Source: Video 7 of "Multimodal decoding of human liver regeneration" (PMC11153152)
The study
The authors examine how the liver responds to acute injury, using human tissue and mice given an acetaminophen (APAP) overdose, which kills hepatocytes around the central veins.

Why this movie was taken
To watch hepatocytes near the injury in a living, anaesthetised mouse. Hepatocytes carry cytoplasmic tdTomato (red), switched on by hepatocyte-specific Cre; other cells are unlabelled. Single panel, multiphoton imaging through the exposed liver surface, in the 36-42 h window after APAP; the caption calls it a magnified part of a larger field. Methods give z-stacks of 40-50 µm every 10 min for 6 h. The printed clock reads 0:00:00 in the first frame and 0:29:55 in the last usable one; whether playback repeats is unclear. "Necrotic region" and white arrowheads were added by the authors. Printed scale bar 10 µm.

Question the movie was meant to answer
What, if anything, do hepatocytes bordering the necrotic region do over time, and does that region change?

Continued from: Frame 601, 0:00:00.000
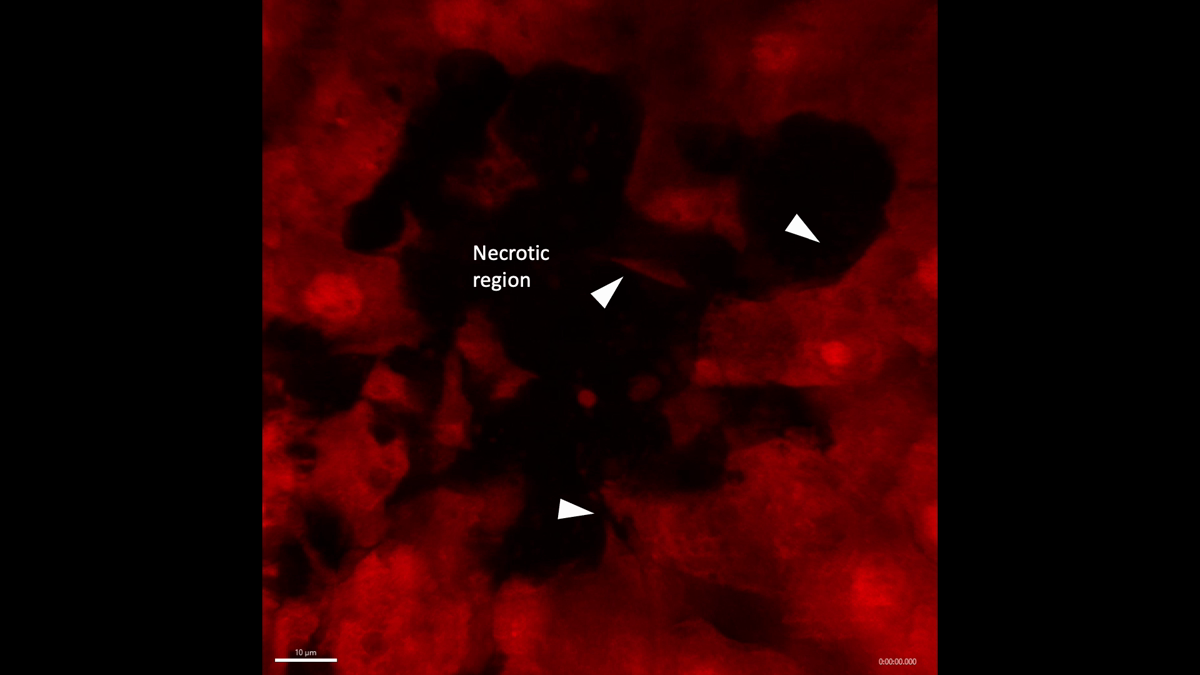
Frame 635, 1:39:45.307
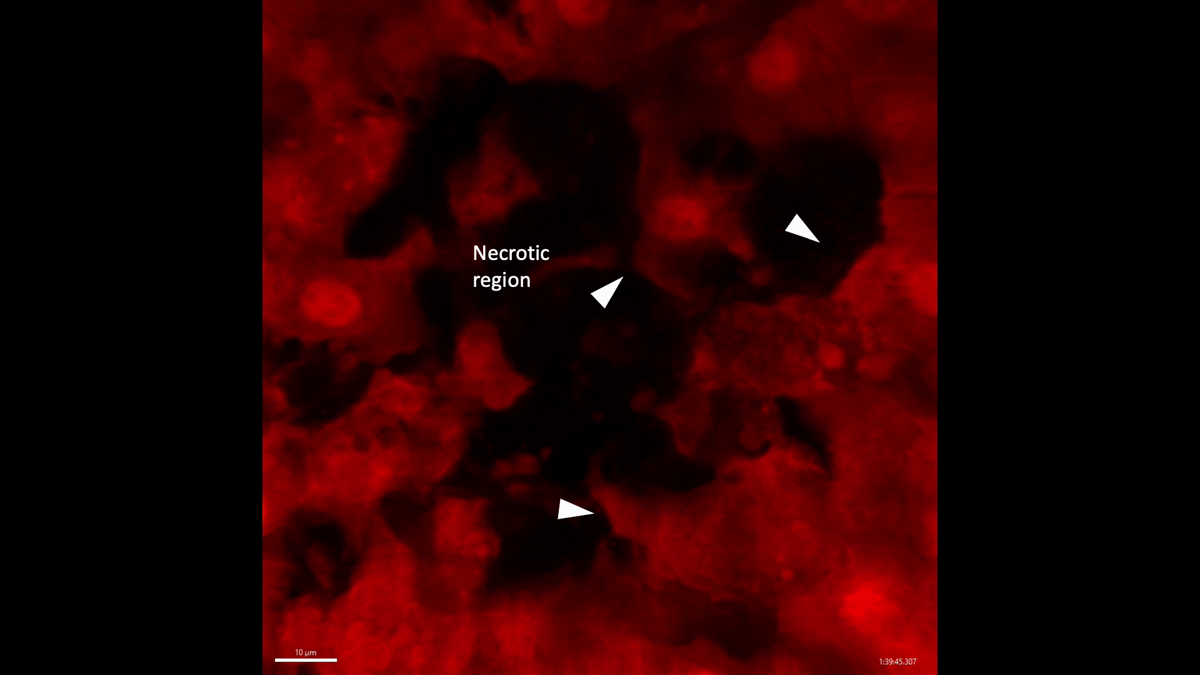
This is still replay, but it shows a hepatocyte between the lesion core and the rounded gap beginning to separate the two spaces. At 0:00 the cell is a narrow wedge with an unlabelled corridor beside it. By 1:10 tdTomato-positive cytoplasm extends along the gap's side, and by 1:40 dim cytoplasm partly fills the corridor, leaving a small pocket. Spreading along surviving matrix or vessel wall could do this. But the cell's nucleus becomes distinct only by about 1:30, so more of its body is probably entering the plane, making this early widening weaker evidence for spreading than later changes made with the nucleus already in view.

The whole tissue also shifts: nuclei far from the lesion move roughly 2 µm in one direction, and the pointed hepatocyte's tip and the lesion's far rim move similarly. Small edge movements along that direction therefore need not be local.

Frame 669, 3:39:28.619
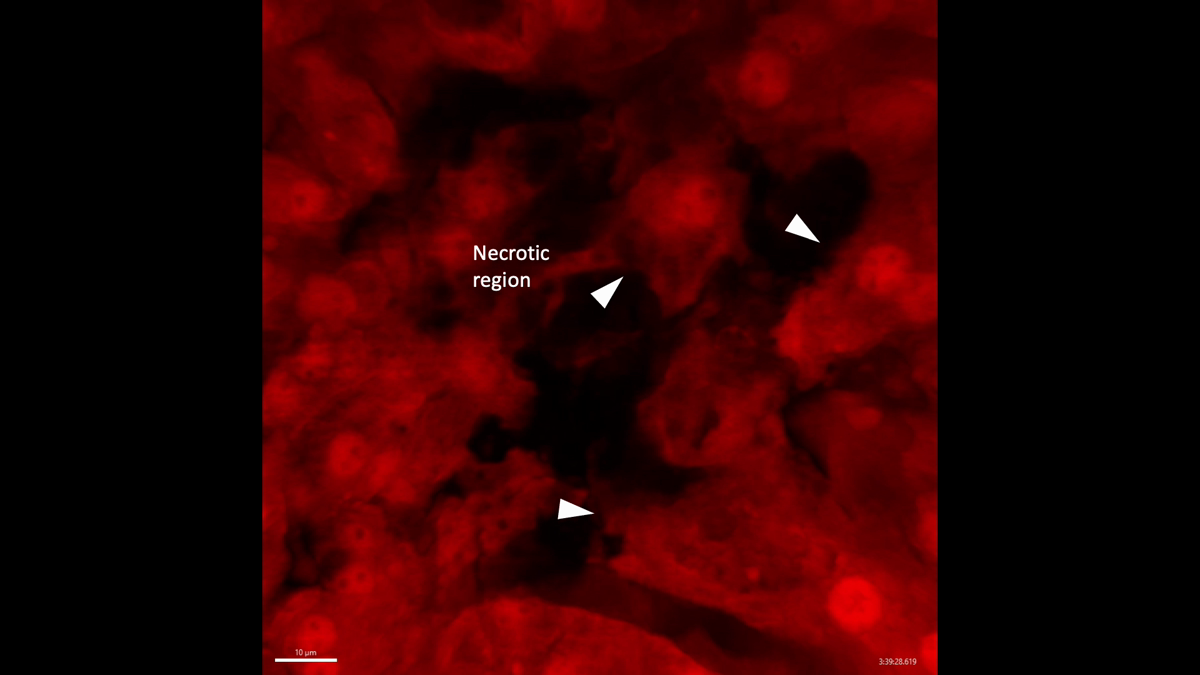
This is replay, with no new biological time, but it suggests that surviving hepatocytes lie within or just beneath part of the space I counted as lesion. The tdTomato-positive island there is ragged and granular at 1:40. By 3:30 it holds a rounder, brighter centre, probably a nucleus, so it is likelier a hepatocyte first caught near its edge than a fragment. The corridor behind it, 8-10 µm wide, stays open to 2:20, then fills mainly by 3:30 as a smooth-edged, nucleated hepatocyte appears alongside. No front crosses it, so deeper cells entering the plane fit better than migration, and the corridor may have been partly a sinusoid.

Below the pointed hepatocyte, a triangular gap between two hepatocyte groups, about 10 µm wide, narrows to a 5 µm cleft, mostly between 2:20 and 2:50, and then persists. Neighbours spreading toward contact could do this, but new nuclei by 3:30 keep changing depth in play.

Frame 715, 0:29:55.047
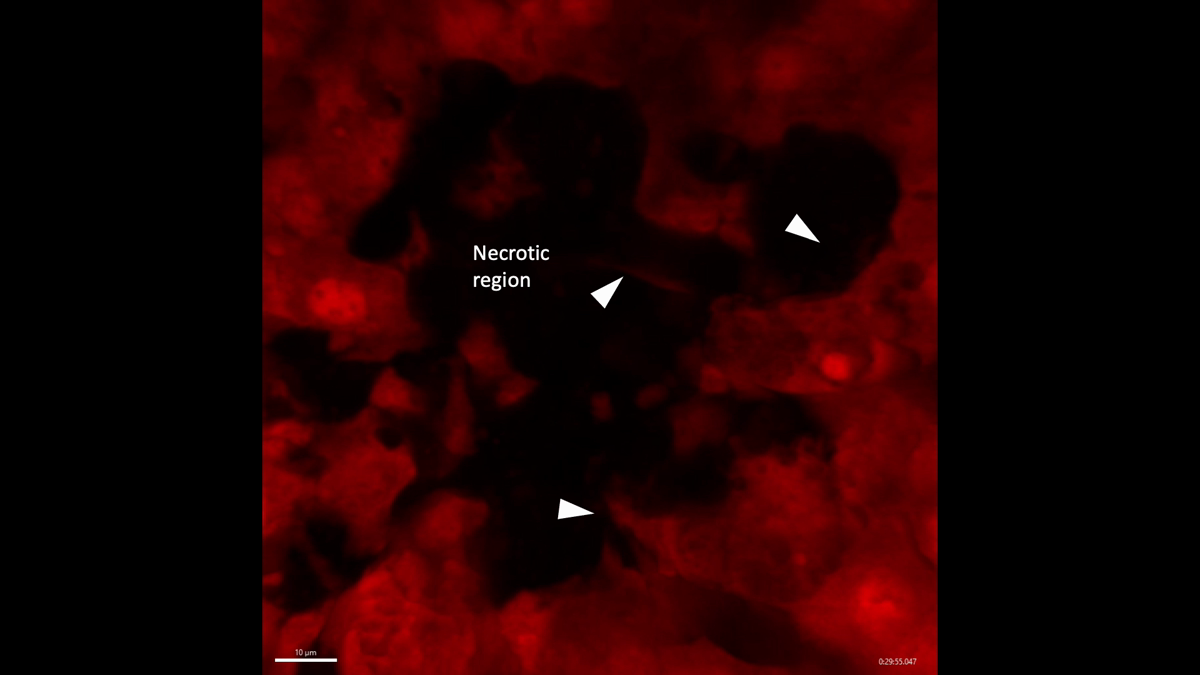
Still replay, with no new biological time, but the border hepatocytes differ in nuclear size. From 3:39 to 4:59 the brightest nucleus, below the lesion, stays round and about 8 µm wide, while many others measure 6-6.5 µm. Twice the DNA needs roughly twice the nuclear volume, so this may be a cell of higher ploidy, common in adult mouse liver. Uneven sectioning exaggerates such differences, and only a DNA stain could settle ploidy.

After the restart, one hepatocyte opposite the upper arrowhead shows an oval nucleus, about 9 µm long with several nucleoli, throughout 0:00-0:30. Its lesion-facing edge hardly moves, and a thin process persists between a rounded gap and the lesion. With the nucleus in view, that stillness is better evidence of a resting edge than the dimming of the nearby slivers, which focus could explain. The cell's retained soluble tdTomato suggests its membrane is intact, so living beside necrosis does not by itself make a hepatocyte advance within half an hour.

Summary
Acetaminophen kills hepatocytes around the central vein, where CYP2E1 makes NAPQI [PMC5968389, PMC10378165]. Survivors must restore both cell number and tissue continuity. Here, 36-42 h after the overdose, tdTomato-positive hepatocytes border an unlabelled lesion about 50-60 µm across, which may also contain debris, immune cells and vessels. The same field is boxed in the authors' wider recording (Supplementary Video 6).

From 0:00 to 1:50, border hepatocytes reshape unevenly: some broaden or join neighbours, others retract or hold still. Unlabelled area in view falls from about 3,000 µm² at 0:00 to 2,300 at 1:40 and 1,100 at 3:30, then to about 750 by 4:20, where it roughly levels off. The core ends near 20 µm. Many nuclei and cell-cell seams sharpen as the space fills, so hepatocytes at other depths probably contribute. After 4:20 the hepatocyte at the upper arrowhead still remodels its edge. No division is visible, and the recording then replays.

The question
Partly. Border hepatocytes do change shape, and the unlabelled region becomes smaller without fully closing (compare 0:00, 1:49, 3:39 and 5:19). The best evidence for active movement is the hepatocyte at the upper arrowhead, whose tip reaches about 4 µm farther from its own visible nucleus between 2:40 and 3:10, and the middle-arrowhead hepatocyte, which broadens into a wedge mostly by 2:50. Spreading or migration, probably driven by actin, fits both. But depth change is a strong alternative for much of the filling. In the wider view, nuclei far from any lesion come and go about as fast as those beside it, and a second lesion shrinks in parallel, with its steepest drop when nuclei change fastest, around 1:50-2:10. The tissue on the two sides also comes only about 3 µm closer. The movie therefore supports local remodelling and apparent narrowing, not a closure rate. Registered z-stacks would separate movement from depth change.

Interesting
A granular hepatocyte below the upper arrowhead contains a bright 4-5 µm body from 0:00, bordered by a dark crescent at 1:49. The cell's profile rounds up, then dims and narrows from about 16 to 13 µm between 2:10 and 3:20, and only a faint ring remains by 3:39, as its neighbour reaches into the space. It could be a late-dying cell with a condensed nucleus being displaced. Low confidence, because it may leave focus. Propidium iodide, a DNA dye and a macrophage reporter could show death and clearance.

The upper-arrowhead hepatocyte forms lobes and knobs, and from 4:39 to 5:19 keeps a thin process about 4 µm long with little further net advance. It may be a retraction fibre or a probe for a foothold; the knobs may be blebs from injury. Moderate confidence in edge activity, low in mechanism. Lifeact imaging every 30 seconds, with Arp2/3 or myosin inhibition, could distinguish these.

Dark seams between hepatocytes opposite that arrowhead persist from about 4:19 to 5:09, one of them a band about 1.5 µm wide that stops short of the lesion. Cells beside necrosis may keep sealed bile canaliculi, limiting leakage. Low to moderate confidence. A fluorescent bile-acid tracer with a ZO-1 reporter would test this.

